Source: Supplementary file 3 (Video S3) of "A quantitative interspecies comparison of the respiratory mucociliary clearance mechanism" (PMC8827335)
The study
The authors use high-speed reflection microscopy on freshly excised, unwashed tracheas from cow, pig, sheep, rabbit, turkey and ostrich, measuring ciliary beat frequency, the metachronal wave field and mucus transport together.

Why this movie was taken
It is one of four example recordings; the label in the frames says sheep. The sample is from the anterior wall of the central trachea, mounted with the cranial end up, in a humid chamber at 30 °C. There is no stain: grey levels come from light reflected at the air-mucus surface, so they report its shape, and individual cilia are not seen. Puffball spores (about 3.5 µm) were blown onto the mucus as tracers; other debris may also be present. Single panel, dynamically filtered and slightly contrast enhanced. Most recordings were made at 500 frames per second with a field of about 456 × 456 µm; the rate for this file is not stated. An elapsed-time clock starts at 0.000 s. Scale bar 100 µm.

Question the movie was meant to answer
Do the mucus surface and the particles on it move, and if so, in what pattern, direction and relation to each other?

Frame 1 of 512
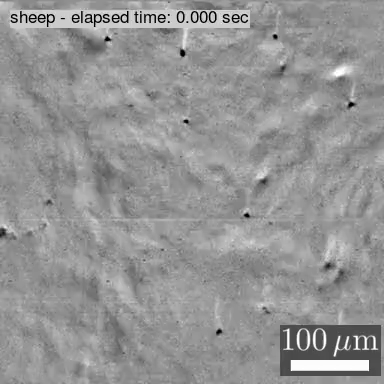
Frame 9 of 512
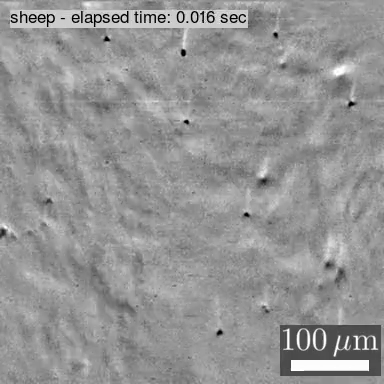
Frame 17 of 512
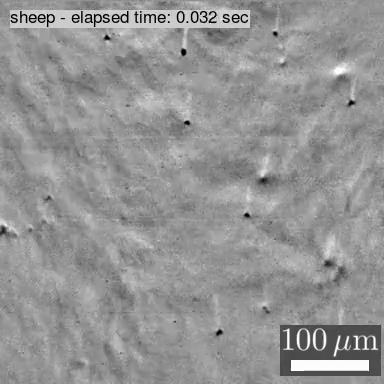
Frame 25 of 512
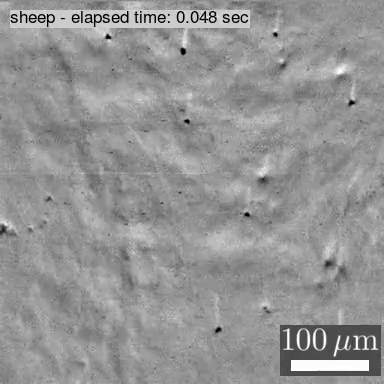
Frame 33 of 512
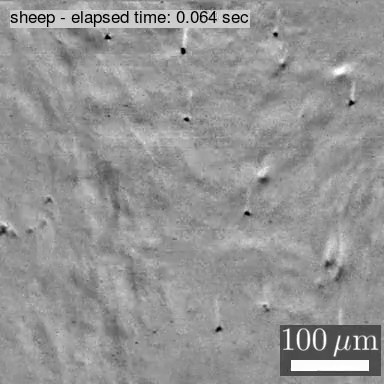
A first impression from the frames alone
The mucus layer turns clockwise as it travels, so the side-to-side speed difference is not pure shear. Seen: cranial advance falls from about 50 µm on the left to about 26-28 µm on the far right, while tracers in the cranial half drift roughly 4-6 µm to the right and caudal tracers drift little or slightly left. Both gradients have the same rotational sense. Inference: a substantial part of what the notes call gentle shear is rotation, so the transport path curves to the right over a distance much larger than the field. That could be a local view of helical clearance or the edge of a large swirl in ciliary orientation. It could also reflect a drag source on the right.

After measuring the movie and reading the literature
Sheep airway mucus slowly turns while it travels
In one half-millimetre patch of sheep windpipe filmed for one second, mucus on the left moved headward almost twice as fast as on the right, and tracking shows mostly sideways shear plus a smaller true clockwise turn.

What cannot be tested comes first. This is one sheep field filmed for one second, the cause is out of reach, and bending of single tracks was not resolved (-2.1 ± 1.3 °/s). Within that limit, the mucus does turn clockwise as it moves, though the turn is the smaller part of the motion.

Cranial speed falls from 50-54 µm/s at the left edge to 26-31 at the far right. Cranial tracers drift right at 3-6 µm/s, while one caudal central spore drifts left at 3.6. A linear field through 14 tracers gives rotation 1.55 times strain [1.34,1.73]; simple shear would give 1. The ratio holds in the first eight beats (1.66) and the next eight (1.50). The caudal spore fits poorly and inflates it, but without it the ratio is still 1.47 [1.29,1.63]. All 55 tracer pairs turned clockwise. The 17 head-tail pairs, which straight cranial shear would turn by at most 0.34°, turned 0.4-3.4°.

The obvious artefacts fail. Injected pure shear was recovered as pure shear. The tissue's beat-amplitude map moved 0-3 pixels against 12-20 for tracers.

About 78% of the vorticity comes from the speed difference and 22% from curvature, with a radius near 2.6 mm. "Not pure shear" is right; "a substantial part is rotation" is fair only as a quarter to a third.

The cause is inferred. Helical clearance explains it poorly, since a steady helix is straight on an opened trachea. Uneven drive or drag under a cohesive sheet is the simplest account: beat frequency is highest at the left edge and amplitude lowest at the far right. Neither gradient is regular, however, and neither measures force. Local wave directions do not follow the turn, but their coherence is low, so a swirl in ciliary orientation stays possible.

It was not shown to repeat in any of the three other movies. Cow and turkey have too few tracers and pig tracks are too scattered; their weak hints run the other way. No general handedness is claimed.

The source paper averages 3-12 tracers into one vector per recording; I found no within-field gradient in the text or the nine figures opened. Its helix is an average tilt. The nearest known work shows closed mucus swirls in human airway cultures. What remains new is modest: a measured shear-to-rotation split in one open stream on intact sheep trachea.

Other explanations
1. Straight-path pure shear. For: explains about three quarters of the vorticity. Against: du/dy non-zero with and without #18, in both halves; 22 AIC units worse, assuming independent tracers. About 0.05.

2. Stage or sample rotation or drift. For: a 2-3 px cranial shift of the amplitude map on the left only, not distinguishable from zero by peak height. Against: far smaller than tracer motion; rigid motion cannot turn pairs unequally. About 0.03.

3. Tracking or filter artefact. Against: injected pure shear is recovered. Caveat: the spots lacked beat wobble. About 0.03.

4. Edge of a large swirl in ciliary orientation. For: the field is of elliptic type, extrapolating to zero speed about 0.75 mm to the right (inference). Against: wave directions do not turn clockwise from left to right: about +29 to +76° in most left tiles, near 0 or up to +41° in the middle, mixed from -38 to +57° on the right, coherence 0.12-0.66 with some reversed peaks. Wave direction is only a proxy for stroke direction, so this is weak. About 0.2 as cause.

5. Local view of helical clearance. Against: a steady helix is straight on an opened wall, so it gives tilt without shear or curvature (geometry). About 0.03.

6. Drag on the right (clump, tethered strand). Not excluded; part of the favoured group and not separable from weaker drive.

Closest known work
Nearest: PMC5799192 (opened by passages): human bronchial cultures where mucus and beads circulate over domains from 10 µm to 6 mm matching circular ciliary order, often at constant angular velocity. Same: mucus rotation above a ciliated epithelium. Differs: closed swirls in culture, with cilia mapped. What is left as new: a shear-to-rotation split of an open, through-going stream on intact sheep trachea, in one field.

PMC7242329 (opened by passages): model and cultures linking swirls and aligned flow to ciliary density and viscosity.

PMC5434541 (opened by passages): bead tracking in excised pig and sheep trachea; favoured tracts and off-axis directions; no velocity-gradient split in the passages read.

PMC13672628 (opened by passages): same group; rotating mucus droplets in culture inserts; tracker that handles arbitrary trajectories.

PMC10661087 (opened by passages) and PMC5596833 (abstract only): strands slowed or reoriented by goblet-cell tethering, a possible drag source.

PMC8827335 is the source.

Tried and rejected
Results against or unresolved: single-track bending (-2.1 ± 1.3 °/s); spore #18 fits the linear field poorly and inflates the turn; wave directions do not follow the turn, and frequency and amplitude gradients are not monotonic; cow, turkey and pig hints run in the opposite sense but are too sparse or noisy. The first loose pig fit (residual 27 µm/s) was discarded.

Rejected explanations: stage motion, tracking bias, straight pure shear.

Six literature searches, and one for the authors' own work, found no such decomposition in native trachea; papers outside the open collection could hold one.

